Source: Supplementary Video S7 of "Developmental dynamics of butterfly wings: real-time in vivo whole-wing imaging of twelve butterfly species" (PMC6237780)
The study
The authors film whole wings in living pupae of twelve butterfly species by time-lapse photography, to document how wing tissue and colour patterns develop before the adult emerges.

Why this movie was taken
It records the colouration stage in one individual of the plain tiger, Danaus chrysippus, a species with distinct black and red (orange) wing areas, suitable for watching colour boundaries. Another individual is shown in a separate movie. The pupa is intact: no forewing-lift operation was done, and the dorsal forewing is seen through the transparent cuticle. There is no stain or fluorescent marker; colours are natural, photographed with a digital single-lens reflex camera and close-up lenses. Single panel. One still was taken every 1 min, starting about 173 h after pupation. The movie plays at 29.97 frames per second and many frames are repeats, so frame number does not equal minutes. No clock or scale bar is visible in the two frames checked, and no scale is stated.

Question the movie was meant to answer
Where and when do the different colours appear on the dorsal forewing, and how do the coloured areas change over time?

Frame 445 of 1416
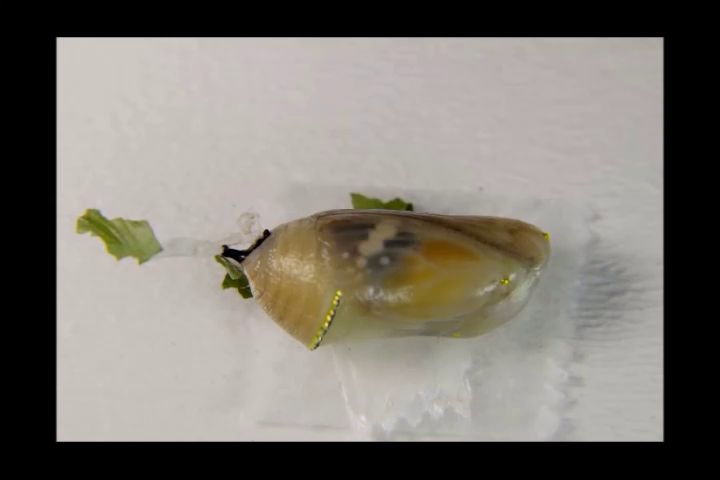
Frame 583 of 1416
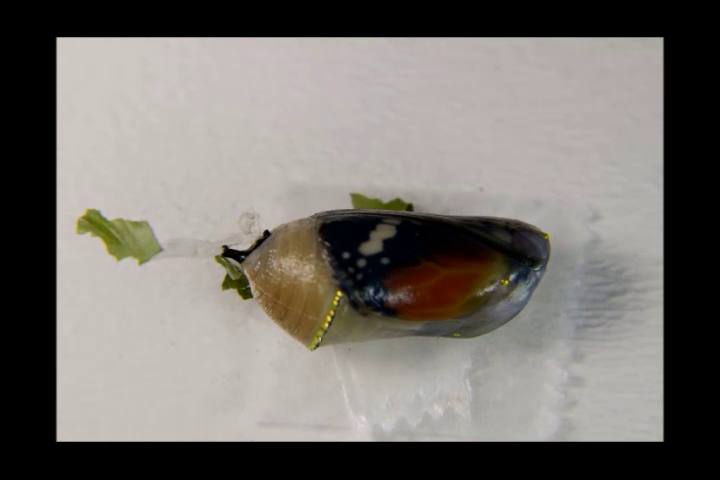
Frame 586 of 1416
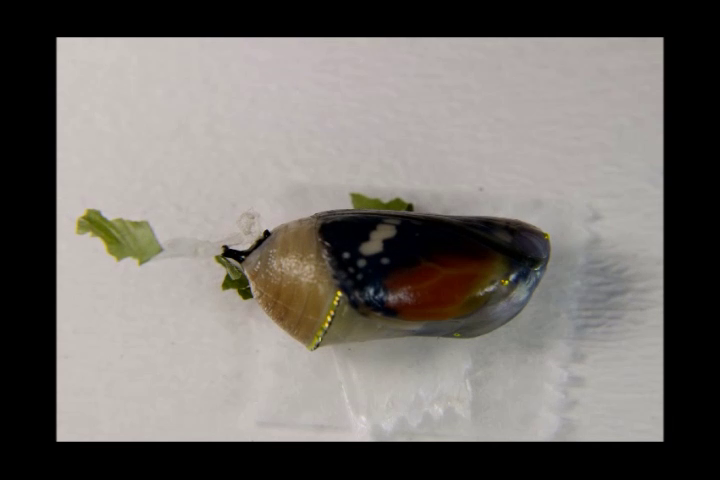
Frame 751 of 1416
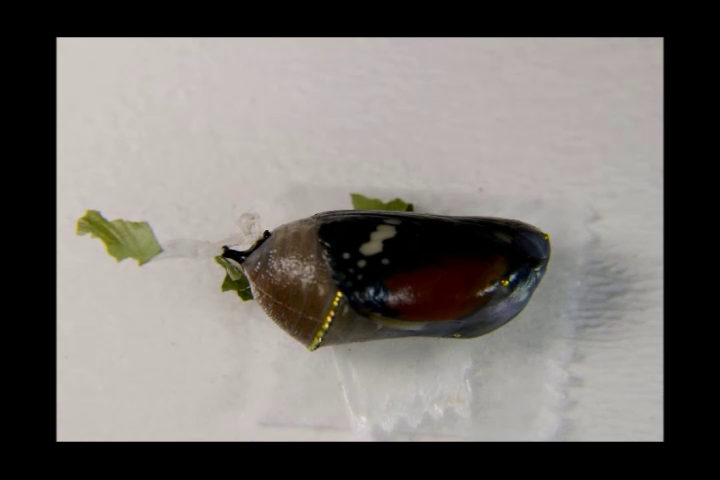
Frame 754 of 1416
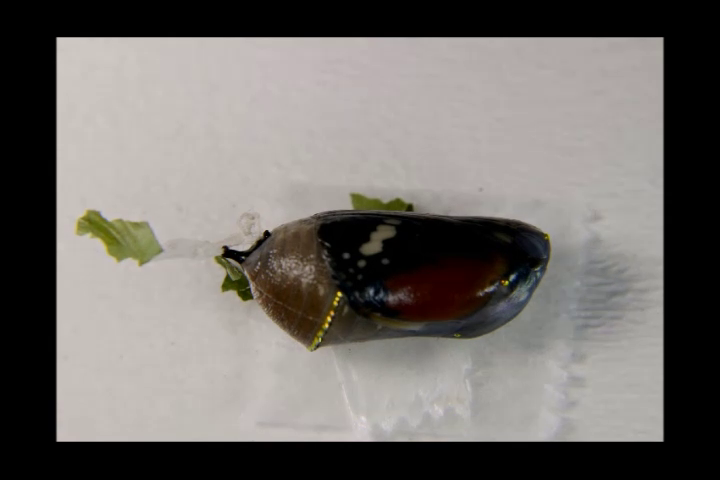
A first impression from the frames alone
The orange area shrinks and then partly comes back before emergence, so the visible colour boundary is not a fixed pigment boundary. Seen: at 445-485 the discal cell is clearly orange. By 566-583 its costal part is black, and by 751-1010 nearly all of it looks black, with the remaining orange sunk to dark red. At 1091-1111 dark orange-red returns over much of its rear part, with a soft gradient toward the costa. Established: pigment deposited in dead scales does not normally vanish within tens of minutes. Inference: part of the retreat was wetting, or dark tissue behind a translucent wing. The lasting costal black is probably melanin, alone or over earlier orange. Boundary movement measured only inside the case would overstate how far melanin invades orange.

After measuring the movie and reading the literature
Orange wing darkens, then returns before emergence
In 3 of 3 filmed Danaus pupae the orange wing area darkened inside the case and brightened again shortly before emergence; in the two where the colour boundary could be measured part of the black advance reversed, probably (untested) because fluid around finished scales is replaced by air.

The deciding test, wetting and drying dissected dark-stage wings, cannot be run on a movie, so the cause below is inferred. What is seen is firm: in 3 of 3 Danaus individuals filmed, orange sinks to dark red inside the case and brightens again shortly before emergence.

In the plain tiger of S7 the orange cell behind the discal cell falls from a red value of 117 at frame 466 to 24 at frame 1009 and climbs to 85 by 1111, while the support stays constant. The costal boundary of the orange retreats about 27 pixels and returns about 17. The most costal strip of the discal cell, orange early on, stays black.

So two things are mixed. A lasting black advance of about 10 pixels is the overpainting the authors describe. Their cited panels (471-501) come before the boundary passes its final place, so their claim stands. Over it lies a reversible darkening.

The return comes in steps: a basal patch brightens early, rear and discal orange from about frame 1051-1066, the abdomen from about 1081, emergence near 1114. Vein texture before and after matches (r = 0.66 for 583 against 1108), so the orange is most likely the same forewing.

A second plain tiger and a Danaus genutia repeat the colour change, and a lifted Vanessa wing regains its red band. Boundary reversal was measurable in only two movies and seen in both, but its size is uncertain. S7 clips black heavily (64% of green values at zero), and its figure still shows a brown discal cell when the movie shows black. S8 is unclipped, yet gives anything from 4 of 16 pixels reversed to 6 of 10.

The favoured cause is that scales lie in fluid that is withdrawn and replaced by air. In the diamondback moth, a 62-minute final stage with newly reflective scales is ascribed to complete absorption of moulting fluid, close to the timing here. Abdomen and, in S6 and S8, white bands brighten too. Against this, the white band of S7 ends no brighter, black wing hardly changes, and the basal patch starts hours early. How much of the earlier darkening is wetting, continuing pigment, or dark tissue behind a translucent wing cannot be separated.

Fig. 6 already displays the sequence without comment in the passages read. The biology is ordinary. What is left is a caution: colour boundaries read at the dark stage can overstate how far black has spread.

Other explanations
(a) Dark layers behind a translucent wing: about 45% as main cause of the slow darkening. Cannot be separated from wetting here; alone it does not explain the return. (b) Returned orange is the hindwing: about 3%. Forewing vein texture of frame 1108 correlates 0.63 with 505, 0.66 with 583, 0.61 with 751; weaker with 466 (0.45) and with clipped 1009 (0.38). (c) Reversible redox change of ommochrome: about 5%; does not explain abdomen or white bands of S6 and S8. (d) Exposure, splice or drift: excluded as main cause (support constant, drift at most 3 px). (e) Black clipping: a real amplifier in S7; S8 is not clipped (lowest mean about 43-56) and still shows reversal, but a smaller one. (f) Wing shift or flattening: the jump of CuA from 28 to 45 between 1063 and 1066 could be movement or sudden air entry; about 10% as main cause. (g) The whole retreat is melanin: contradicted by the return.

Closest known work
Nearest opened: PMC8950211, Plutella xylostella: in the last about 62 min before emergence the pharate adult scales show metallic reflection, attributed to full absorption of moulting fluid. Same: timing and late gain in scale reflection. Left as new: measured darkening and return of a pigment field and its boundary in butterflies. PMC6237780 (source, opened): figures show the sequence, passages read discuss only overpainting. PMC3931798 (opened in part): pigment deposition continues until just before eclosion and lifted wings are covered against fluid evaporation; no reversal in passages read. PMC5899422 and PMC9780745 were seen only as search results.

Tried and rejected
Exposure drift, movement and splices: rejected. Hindwing source: disfavoured by vein match. Uniform brightening at one instant: rejected, abdomen starts about 15-20 frames after the orange (12 frames at half-recovery). S11 as negative control: unusable. Lifted S3 as negative control: it brightened instead. Fixed threshold in S7 (R-B>15, one column set: y 238 at 505, 274 at 1048, 250 at 1108): same direction, but affected by clipping. S6 half-height: glare, unusable. S8 boundary depends on method: a check (columns 320-345) gives 222-238-234, only 4 of 16 px reversed (4 of 10 from frame 4891); a check gives 6 of 10, 4 of 6 and 2 of 2 px. The onset map in S7 is biased late where black is clipped. Eight literature searches returned no report of this reversal in butterflies.

